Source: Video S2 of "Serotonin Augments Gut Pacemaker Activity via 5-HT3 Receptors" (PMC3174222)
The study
The authors use calcium imaging, microelectrode arrays, RT-PCR and immunostaining to ask whether and how serotonin (5-HT) acts on interstitial cells of Cajal (ICC), the pacemaker cells of the gut, in mouse ileum.

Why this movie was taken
It is the 5-HT (10 µM) recording of a pair; Video S1 is the control. The sample is a piece of ileal muscle layer (about 5 mm × 20 mm) with the myenteric plexus, from a BALB/c (wild-type) mouse, loaded with the calcium dye Fluo-3. Nifedipine (1 µM) and TTX (250 nM) are present to suppress smooth muscle and nerve activity. It is a single-panel ratio movie: each image is divided by one taken at basal calcium, so black means a ratio of about 1 (no change); brighter, warmer colours presumably mean higher calcium. The tissue is larger than the frame, so its outline is not seen. Images were acquired every 300 ms; playback speed is not stated, and no clock or scale bar is visible in the frames supplied.

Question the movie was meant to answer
What is the pattern of calcium activity, in space and time, in this tissue in the presence of 5-HT?

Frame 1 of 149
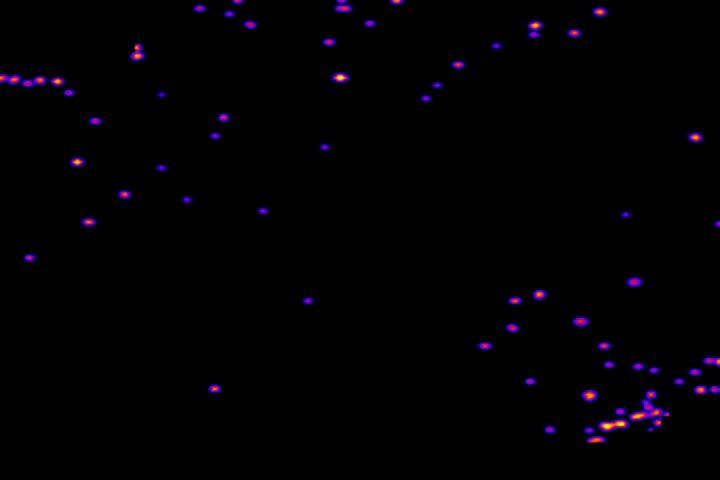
The tissue is ileal muscle with its myenteric plexus, where interstitial cells of Cajal (ICC) form a network between the circular and longitudinal muscle. From other work, ICC pace the gut by releasing calcium from the endoplasmic reticulum through IP3 receptors. This opens calcium-activated chloride channels (Ano1), and the resulting depolarisation spreads through the coupled network and into smooth muscle as a slow wave. Normally the muscle then admits calcium through L-type channels and contracts. Here nifedipine blocks those channels and TTX blocks nerve spikes, so coordinated calcium rises should come mainly from ICC, although Fluo-3 is not cell-specific. The 5-HT is already present, so the movie asks how pacemaking runs under it; its effect has to be judged against the control movie. TTX would not stop 5-HT acting directly on receptors on ICC or on nerve cell bodies.

At this moment the network is close to basal calcium, probably between pacemaker events: nearly all the tissue sits at a ratio near 1, with no regional rise or wavefront. Only scattered small foci exceed baseline, clustered at one corner of the field and strung in a short row at the opposite edge. They may be local calcium rises in single cells or processes, but fixed ratio artefacts would look the same in one frame.

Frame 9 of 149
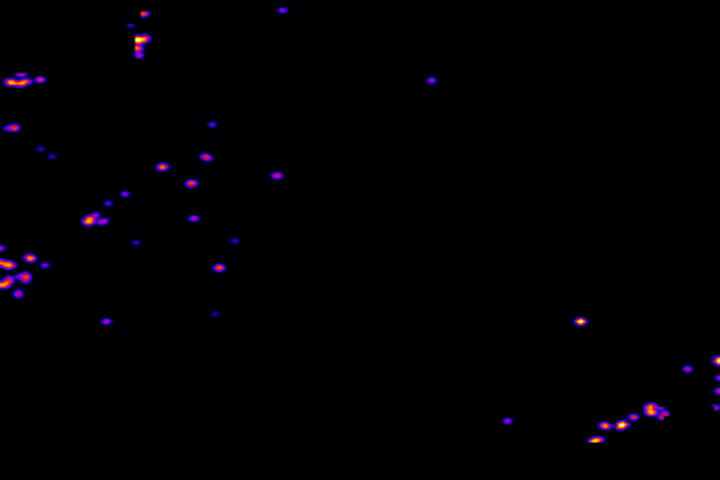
The network stays near basal calcium for most of this interval, then one side appears to begin a calcium rise. Most of the scattered foci from the first frame are gone by the next, so they were not fixed artefacts as I allowed. They may have been the tail of an earlier event, or noise near the display threshold. The tissue then stays quiet for about 1.5 s: every third movie frame only repeats the one before, so three movie frames carry two 300 ms images.

In the current frame, many sites exceed baseline together at the edge opposite the persistent corner cluster, densest at the border and sparser inward. This could be ICC starting to release stored calcium nearly together, with the event starting at or entering from that border. One frame cannot show propagation or rule out another brief flicker.

The corner cluster flickers throughout without spreading, which fits a local ratio artefact or uncoupled local activity better than a pacemaker driving the field.

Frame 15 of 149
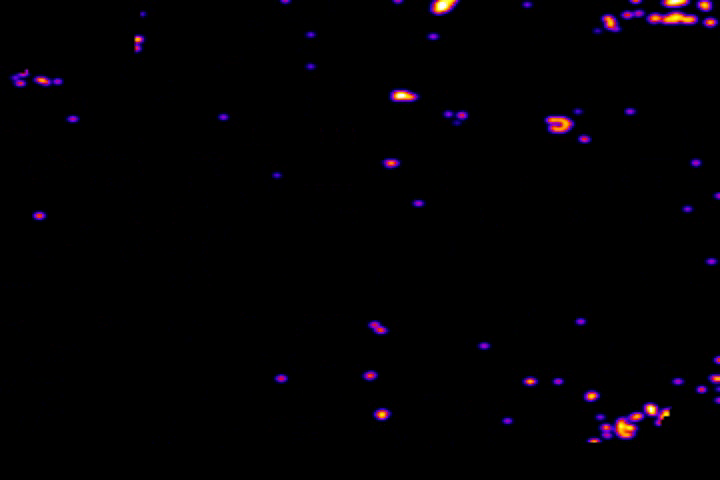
The ICC network has just carried a calcium event across the field, and most of it has returned to near basal. The rise that began at the border was no brief flicker: about 0.3 s later many sites through the middle of the tissue are recruited. Sites near the starting border then fade while central ones stay high, a patchy group in the far half follows, and the far corner away from the flickering cluster peaks last, about 0.6 s after the middle, and is only now fading. This order fits a pacemaker wave passing through coupled ICC, probably by depolarisation triggering store release in successive cells, although near-simultaneous release with differing local delays is possible.

The strongest central patches hold their positions as they rise and fade, so they are probably groups of ICC releasing calcium rather than moving tissue. Each is active for roughly a second, perhaps ending as IP3 receptors inactivate and SERCA refills the stores. In ICC of mouse small intestine, calcium likewise rises in clusters of asynchronous local releases within about 1 s (PMC7093646).

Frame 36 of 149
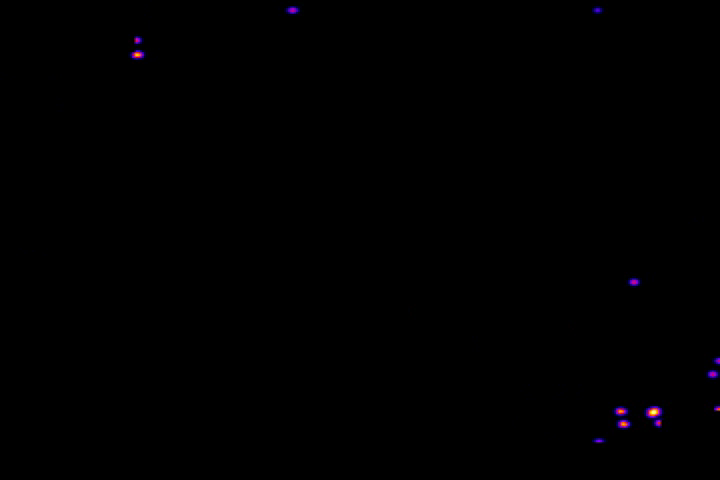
The ICC network has finished its calcium event and stays near basal through the whole interval. The last strong sites, in the corner the event reached late, fall below threshold within about 0.9 s of the previous frame, after the central patches. This fits a refractory pause, probably while SERCA refills the endoplasmic reticulum and IP3 receptors recover, though the ratio shows only that cytosolic calcium is low. No second coordinated rise occurs in the 14 new images, about 4 s, since the last note.

The corner cluster never recruits the centre. It flickers after the wave, thins almost to nothing about 1.5 to 2.5 s later, when the other scattered sites are sparse too, and then returns. A few nearby sites reappear in exactly the same places, as does a pair near the opposite side. The shared thinning suits a small shift of the whole baseline ratio acting on pixels with dim fluorescence; local uncoupled release remains possible. Neither acts as a trigger here.

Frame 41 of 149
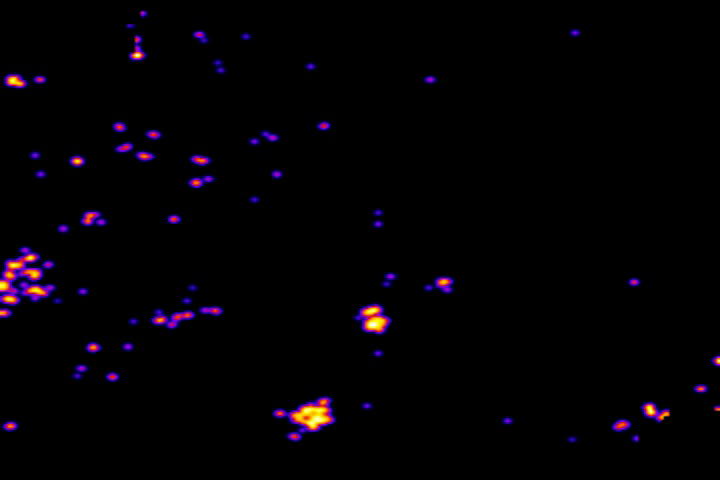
The ICC network has begun a second coordinated calcium rise, again at the border where the first appeared. Just before this frame, only a few weak sites exceed baseline there. One image later, 0.3 s, a dense group midway along that border is high, many sites across that half of the tissue are active, and two strong patches have risen near the middle. The far half is still largely basal.

The border group that led the first event leads again. Apart from rare single flickers, it has been silent between the two. That suggests a pacemaker site in or beyond that border, probably because its ICC recover or release calcium earliest, then recruit coupled neighbours by depolarisation. Two central patches rise in the same image, ahead of some tissue between, so the front is patchy; uneven ICC density, dye loading or excitability could explain this.

The onsets are 21 distinct images apart, about 6.3 s. The corner cluster flickers as before and does not lead this rise either.

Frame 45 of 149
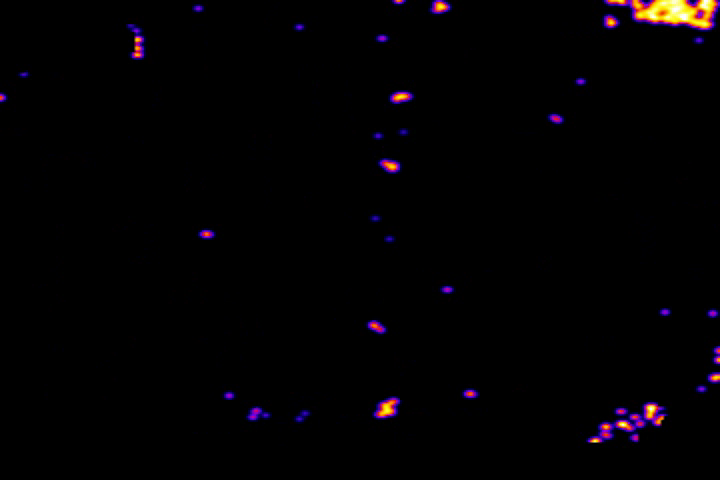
The ICC network has carried its second calcium event across the field and is already back near basal calcium almost everywhere. The starting border group is at full strength one image, 0.3 s, before the middle peaks. Calcium in the far half then peaks as the border fades, including a patchy group lying between the middle and the far corner. In the current frame only that corner, last before, still holds high calcium, with a few remnants in the middle. The same order twice fits ICC passing depolarisation along a repeated route, though fixed local delays in store release could also repeat.

The central patches swell in place within one image and mostly collapse within about two more, so the release is brief, probably ended by IP3 receptor inactivation and calcium reuptake into the stores. The flickering corner cluster fills out as the far side rises, beyond anything it showed at rest, so it is probably partly recruited.

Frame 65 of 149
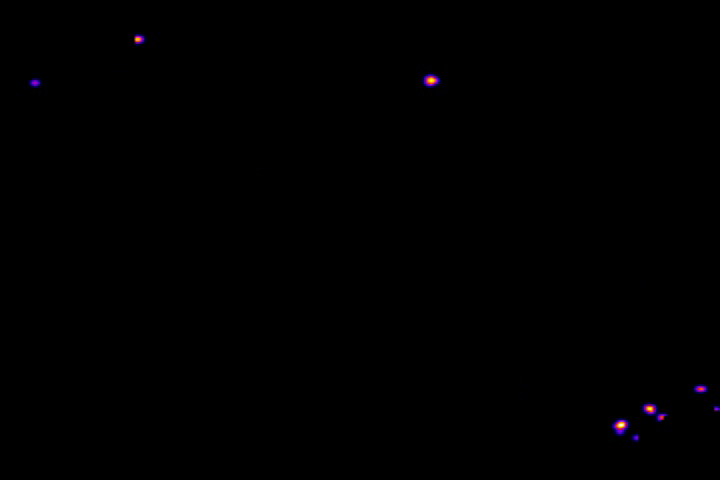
The ICC network is in its second quiet phase, and calcium release is no longer coordinated across the tissue. The late corner, the last part still high, falls almost to basal in about 0.6 s and is basal within 1.2 s. The rest then stays near a ratio of 1 for about 3.5 s, with no crossing anywhere in that time. The pause is probably set by store refilling and IP3 receptor recovery, though the ratio shows neither.

Single sites still rise briefly, one in the middle earlier and another in the upper middle now, but none has visibly recruited neighbours. They could be release too small to depolarise the network, or noise. The corner cluster has thinned since the wave, consistent with partial recruitment, but it still flickers. The starting border shows no new rise yet.

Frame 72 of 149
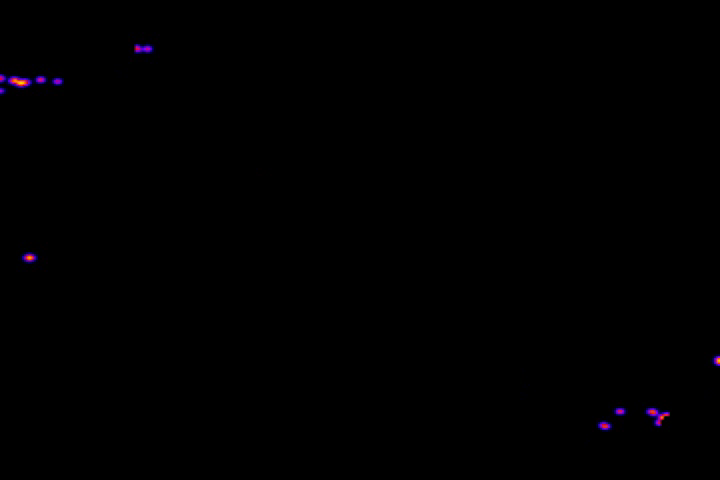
The ICC network is still near basal calcium, but cells at the border that started both earlier events may be beginning a third. Two groups there are active in the current frame. The more obvious is a short row running inward from the edge, but it has flickered through every pause without a wave following, so it is a poor guide. The more telling is a separate site farther along the same border. It lies in the group that fired first in both earlier events and has been basal throughout this pause.

This comes 21 distinct images, about 6.3 s, after the second onset, the same as the first interval, which fits ICC there recovering their stores and releasing first again. One weak site is thin evidence, and the middle has not yet responded, so this could still be subthreshold release or noise.

The lone upper-middle site stays high for one more image, then is gone, without recruiting neighbours, so local release there, if real, did not trigger a wave. The corner cluster merely flickers.

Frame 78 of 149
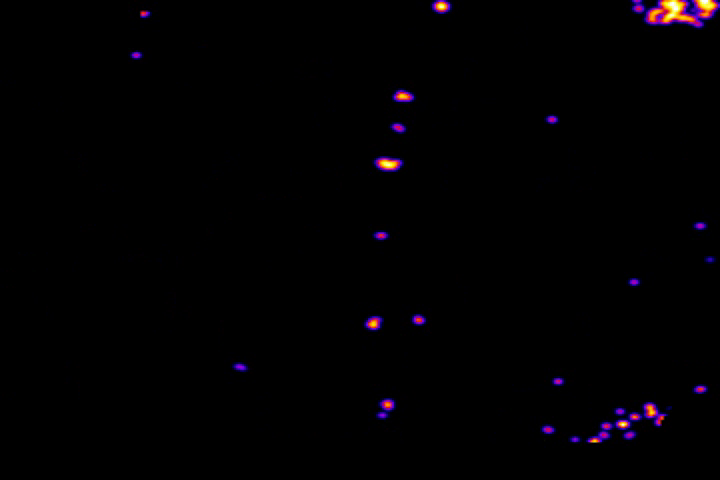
The ICC network has fired a third coordinated calcium event and is already recovering, so the weak border site I hesitated over did precede a wave. One image after it, the border group that led before is at its strongest and patches through the near half and middle are rising, while the flickering row nearby has faded. The middle then peaks as the far side joins, and the late corner rises strongly only as the middle shrinks; it is now the main site still high. The crossing from border to late corner takes about 1 s.

The event is smaller than the first two: at its peak it covers about two-thirds of the first event's active area. The central patches stay nearly as large, and most of the loss is among weaker sites around them. That could mean less release at the margins, or a slight fall of the whole ratio, as dye bleaching would cause.

Three events in the same order at nearly equal intervals strengthen the case for a pacemaker at or beyond that border driving coupled ICC. Fixed local delays remain possible. The flickering cluster stays at its resting size while the near half rises, then fills out with the far side, which supports partial recruitment.

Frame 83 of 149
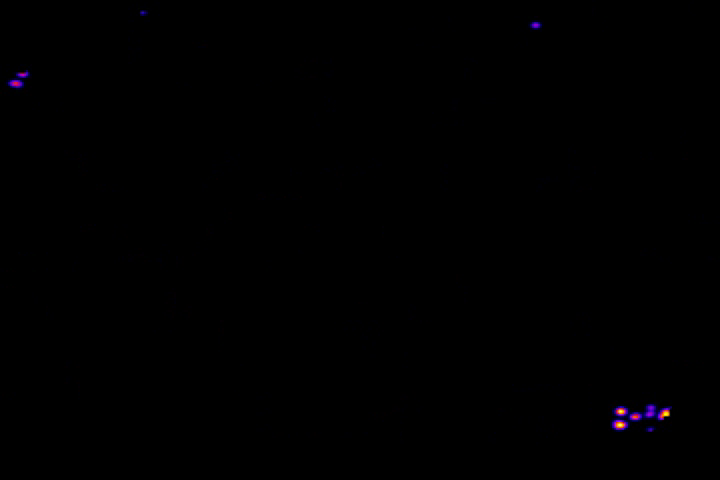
The ICC network finishes its third calcium event and goes quiet. The middle patches, a few still raised in the previous frame, are basal by the next distinct image. The late corner shrinks over the same step and is gone one image later, about 0.6 s in all. Calcium therefore clears in the order it rose, as it did after the earlier events. This fits each group of ICC ending its own release after a similar time, probably by IP3 receptor inactivation and SERCA uptake, rather than one signal switching off the whole field.

A few sites on the starting side rise while the late corner fades, vanish, and are followed by a weak pair at that border. None recruits neighbours, and it is too soon for a fourth event at the earlier spacing, so this is probably isolated release or noise.

The flickering cluster loses its outlying sites as the wave ends but stays active, further supporting partial recruitment.

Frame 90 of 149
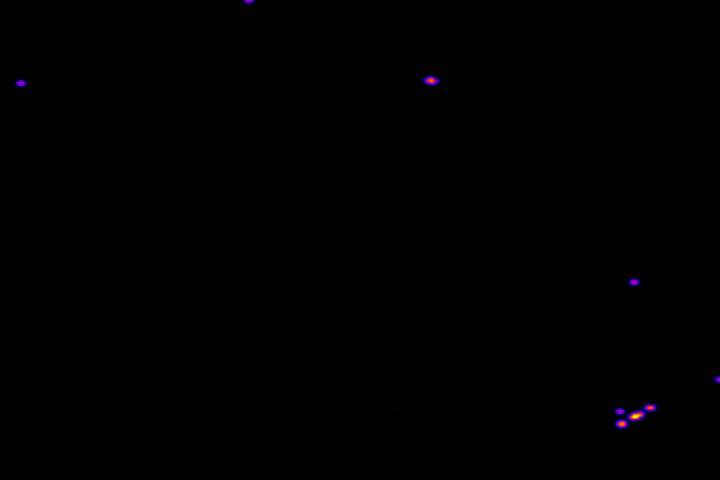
The ICC network stays in its third quiet phase, with nearly all the tissue at basal calcium and no coordinated rise. The longest gap between views is three movie frames, shorter than the earlier crossings, so a full wave is unlikely to have been missed. Only about 18 movie frames have passed since the third onset, against roughly 31 between earlier onsets, so a pause here fits slow recovery of the stores and IP3 receptors, which the ratio does not show directly.

Single sites still rise. One in the upper middle strengthens over two consecutive frames, and a weak one sits again at the starting border, but neither recruits neighbours. These could be small releases into a network not yet excitable enough to respond.

The corner cluster thins to a few sites, then refills in different places one frame later. That is faster than the roughly one-second release of the wave patches, which tilts me toward noise for much of its resting flicker, though brief local release remains possible.

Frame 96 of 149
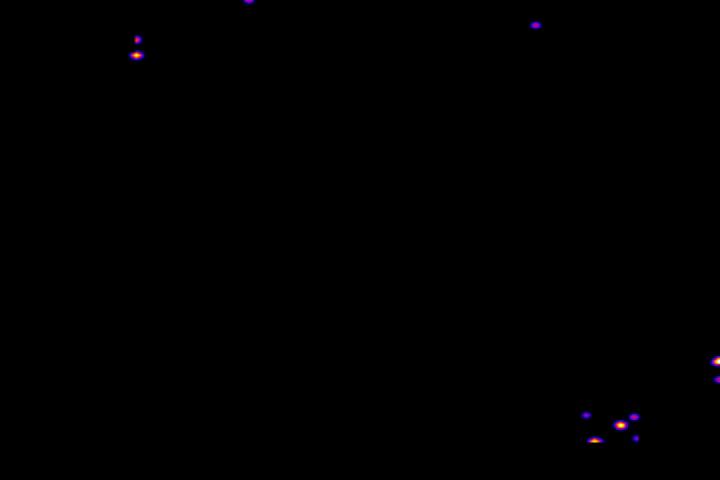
The ICC network is still in its third quiet phase, now about 24 movie frames after the last onset, with most tissue at basal calcium and no wave. Earlier onsets were roughly 31 frames, or about 6.3 s, apart, so continued silence fits ICC that have not yet recovered enough to fire together, though the ratio shows neither store filling nor excitability.

Isolated sites keep changing. The upper-middle site that had strengthened is gone at the next change of image, and scattered sites on the starting side vanish one image later. A close pair in the starting half is up again. It is the same pair that has come and gone in the same places in every pause so far, with no wave following from it. Its reappearance therefore says little about real release and suits noise over fixed dim spots.

The corner cluster reshuffles almost every image, as expected of noise, while a site near it at the field edge disappears and returns in place, either from local release or dim baseline fluorescence there.

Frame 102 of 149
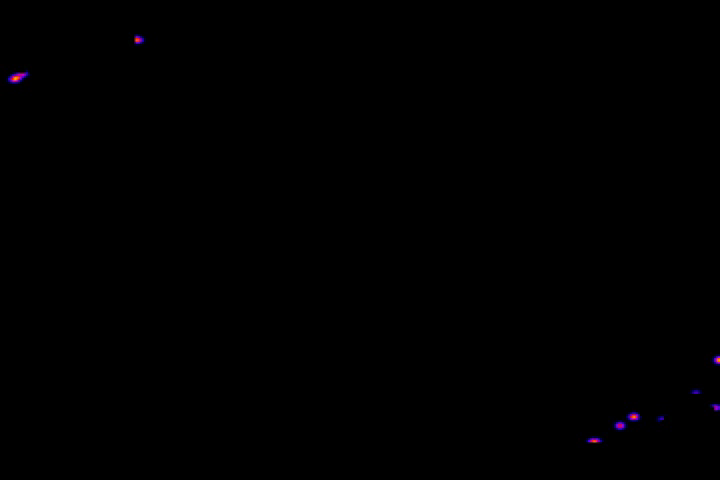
The ICC network is still near basal calcium, although the timing would allow a fourth event soon: this is 30 movie frames, about 6 s, after the third onset, close to the earlier spacing. A weak site just inside the starting border strengthens and lengthens inward over the last two images. It belongs to the short row that has flickered in every pause, however, and the neighbouring border group that actually led the earlier events is silent. I would therefore not read it as ICC beginning to release ahead of a wave, and nothing beyond it has been recruited.

The close pair in the starting half now shows its two members separately, each in its old place, which again suits noise over fixed dim spots at least as well as local release. The corner cluster keeps reshuffling, and the site at the field edge near it comes and goes in place without spreading.

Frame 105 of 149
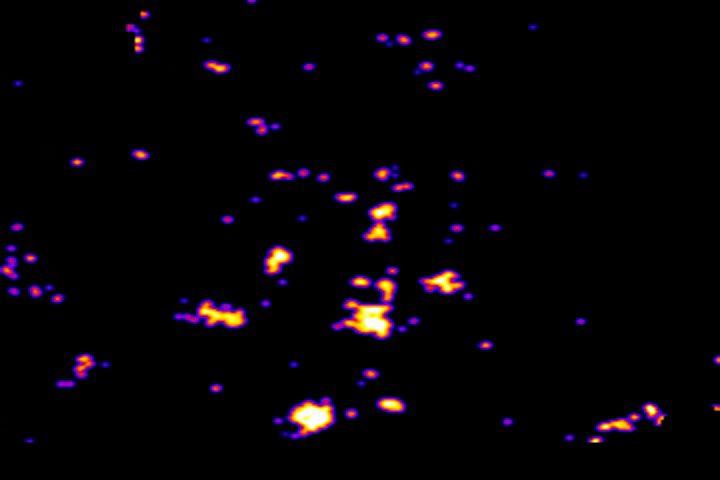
The ICC network has fired its fourth coordinated calcium event, about 32 movie frames or 6.3 s after the third onset, so the rhythm under 5-HT has stayed nearly regular over four events. A few weak sites along the starting border and one isolated site farther inward rise first. They include the border group that led the earlier events, which had been silent through the pause. One image, 0.3 s, later, patches throughout the middle are strongly active while the far half is still largely basal.

The near-to-far order holds and the border still leads in time, although its sites are sparser and weaker than before. That keeps a pacemaker at or beyond that border likely. Depolarisation probably crosses the coupled ICC almost as fast as the sampling, with the patches showing where release is largest; near-simultaneous release with local delays is also possible.

The flickering site I noted nearer the border's end fades as the wave rises, so it was not the trigger. The corner cluster is fuller, beginning to fill as the middle fires.

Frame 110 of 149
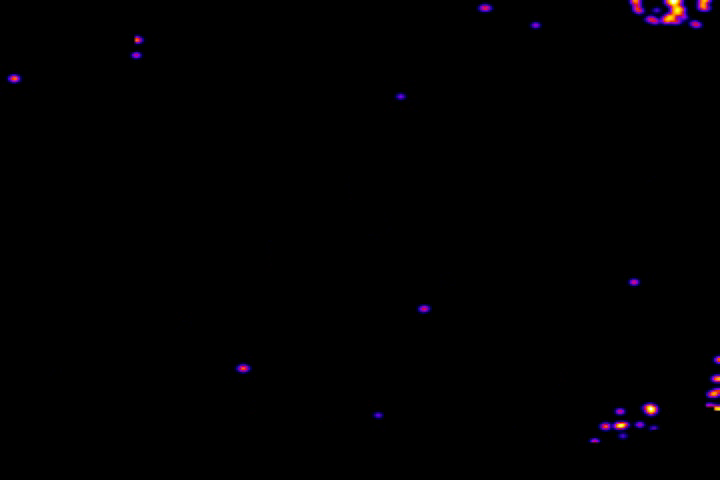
The ICC network completes its fourth calcium event, and calcium clears in the same near-to-far order as before. The starting border is already basal by the first change, and the patch nearest it is breaking up while the central ones stay strong. The last strong central remnants then form a narrow band roughly parallel to that border. The late corner, nearly quiet until now, rises only as the middle collapses, and stays high after the middle is basal.

The event reaches only about two-fifths of the first one's active area. Losses are greatest around the margins, including the group between the middle and the late corner, which fired clearly in earlier events and is now a few weak sites. The late corner still answers on time, so the signal probably crosses that tissue even when little release is visible there; arrival from outside the field or a fixed local delay is also possible. Fading margins with preserved central patches could reflect weaker ICC release, or dye bleaching pushing weak sites below threshold.

The retreating band is what a depolarisation front through coupled ICC could leave behind. The flickering cluster gains sites as the wave passes, then thins, again consistent with partial recruitment.

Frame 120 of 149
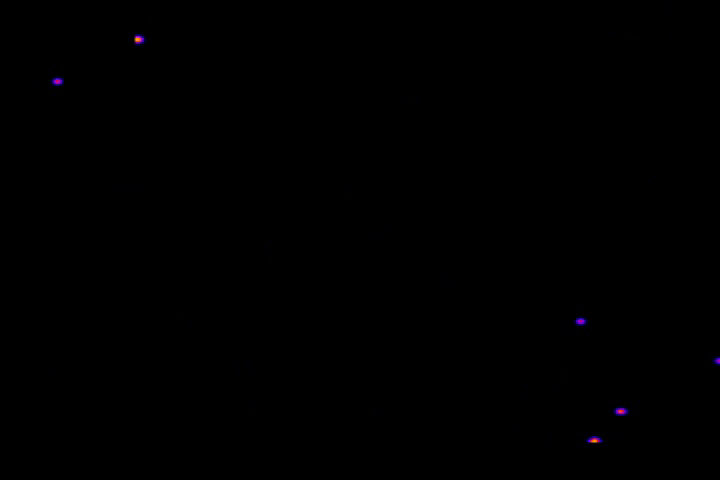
The ICC network ends its fourth calcium event and enters another quiet phase. The late corner, the last part still high, collapses almost to basal by the next image, leaving only faint remnants at the field edge, and no further wave occurs up to the current view. Only about 16 movie frames, roughly 3.3 s, have passed since that onset, about half the usual interval, so the pause fits stores and IP3 receptors still recovering.

The edge sites beside the flickering cluster fall together with the late corner, which is consistent with partial recruitment there. The cluster's strongest site outlasts them and is gone in the current frame, where the cluster is nearly silent. That need not mean sustained release: between events such sites are no likelier to stay on than to reappear, while the wave patches stay on for several images in a row. Noise over fixed dim spots therefore remains the better reading of the resting flicker. In the starting half, one isolated site disappears and returns in place, without recruiting neighbours.

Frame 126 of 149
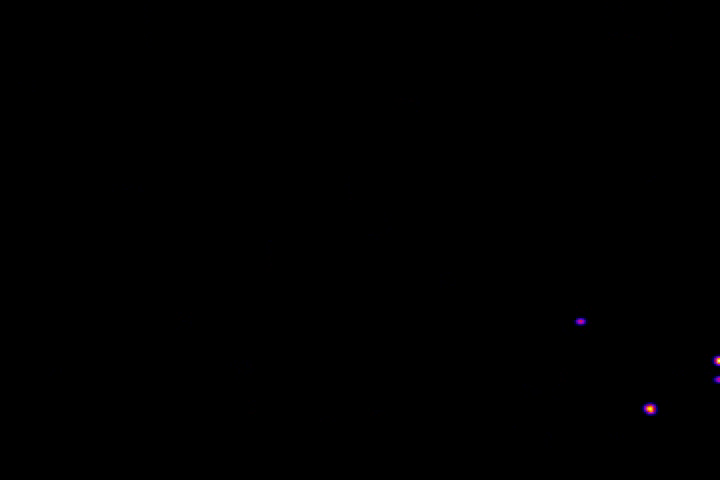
The ICC network stays in its fourth quiet phase, with nearly all tissue at basal calcium about 22 movie frames, or 4.5 s, after the last onset. Earlier onsets came roughly 31 frames apart, so ICC have probably not recovered enough to fire together, though this is inferred from timing alone.

The side where events usually begin falls silent: two isolated sites give way to one in a slightly different place, then none. No build-up of local release is therefore visible there.

Near the flickering cluster, one site at the field edge is up in most images, drops out briefly and returns in the same place, now with a weak neighbour, without recruiting the interior. It has done this in every pause, with no lasting rise, which suits dim baseline fluorescence amplifying small changes better than a growing local release. The cluster itself reshuffles down to one strong site, and a lone site farther inward vanishes and returns in place, so none of this activity can be told from noise.

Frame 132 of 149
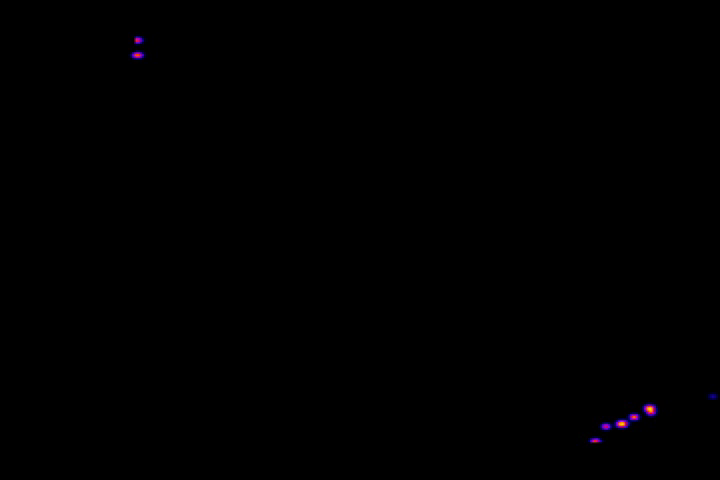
The ICC network is still in its fourth pause, about 28 movie frames or 5.4 to 5.7 s after the last onset, so a fifth event is nearly due if the earlier spacing of about 6.3 s holds. On the starting side, the close pair that flickers in every pause comes back: one member appears, drops out for an image, then both are present. The border group that led earlier events is still basal, so nothing here marks ICC there nearing release.

The field-edge site near the flickering cluster drops out in the current frame without having recruited the interior. It has switched on and off in place throughout, so this need not be the end of a local release.

The cluster's strongest site vanishes and returns in exactly the same place, now at the end of a slanting row of five. All five are places where sites have flickered repeatedly, so aligned dim baseline fluorescence explains the row at least as well as an elongated cell or muscle bundle, and there is no sign of it driving the network.

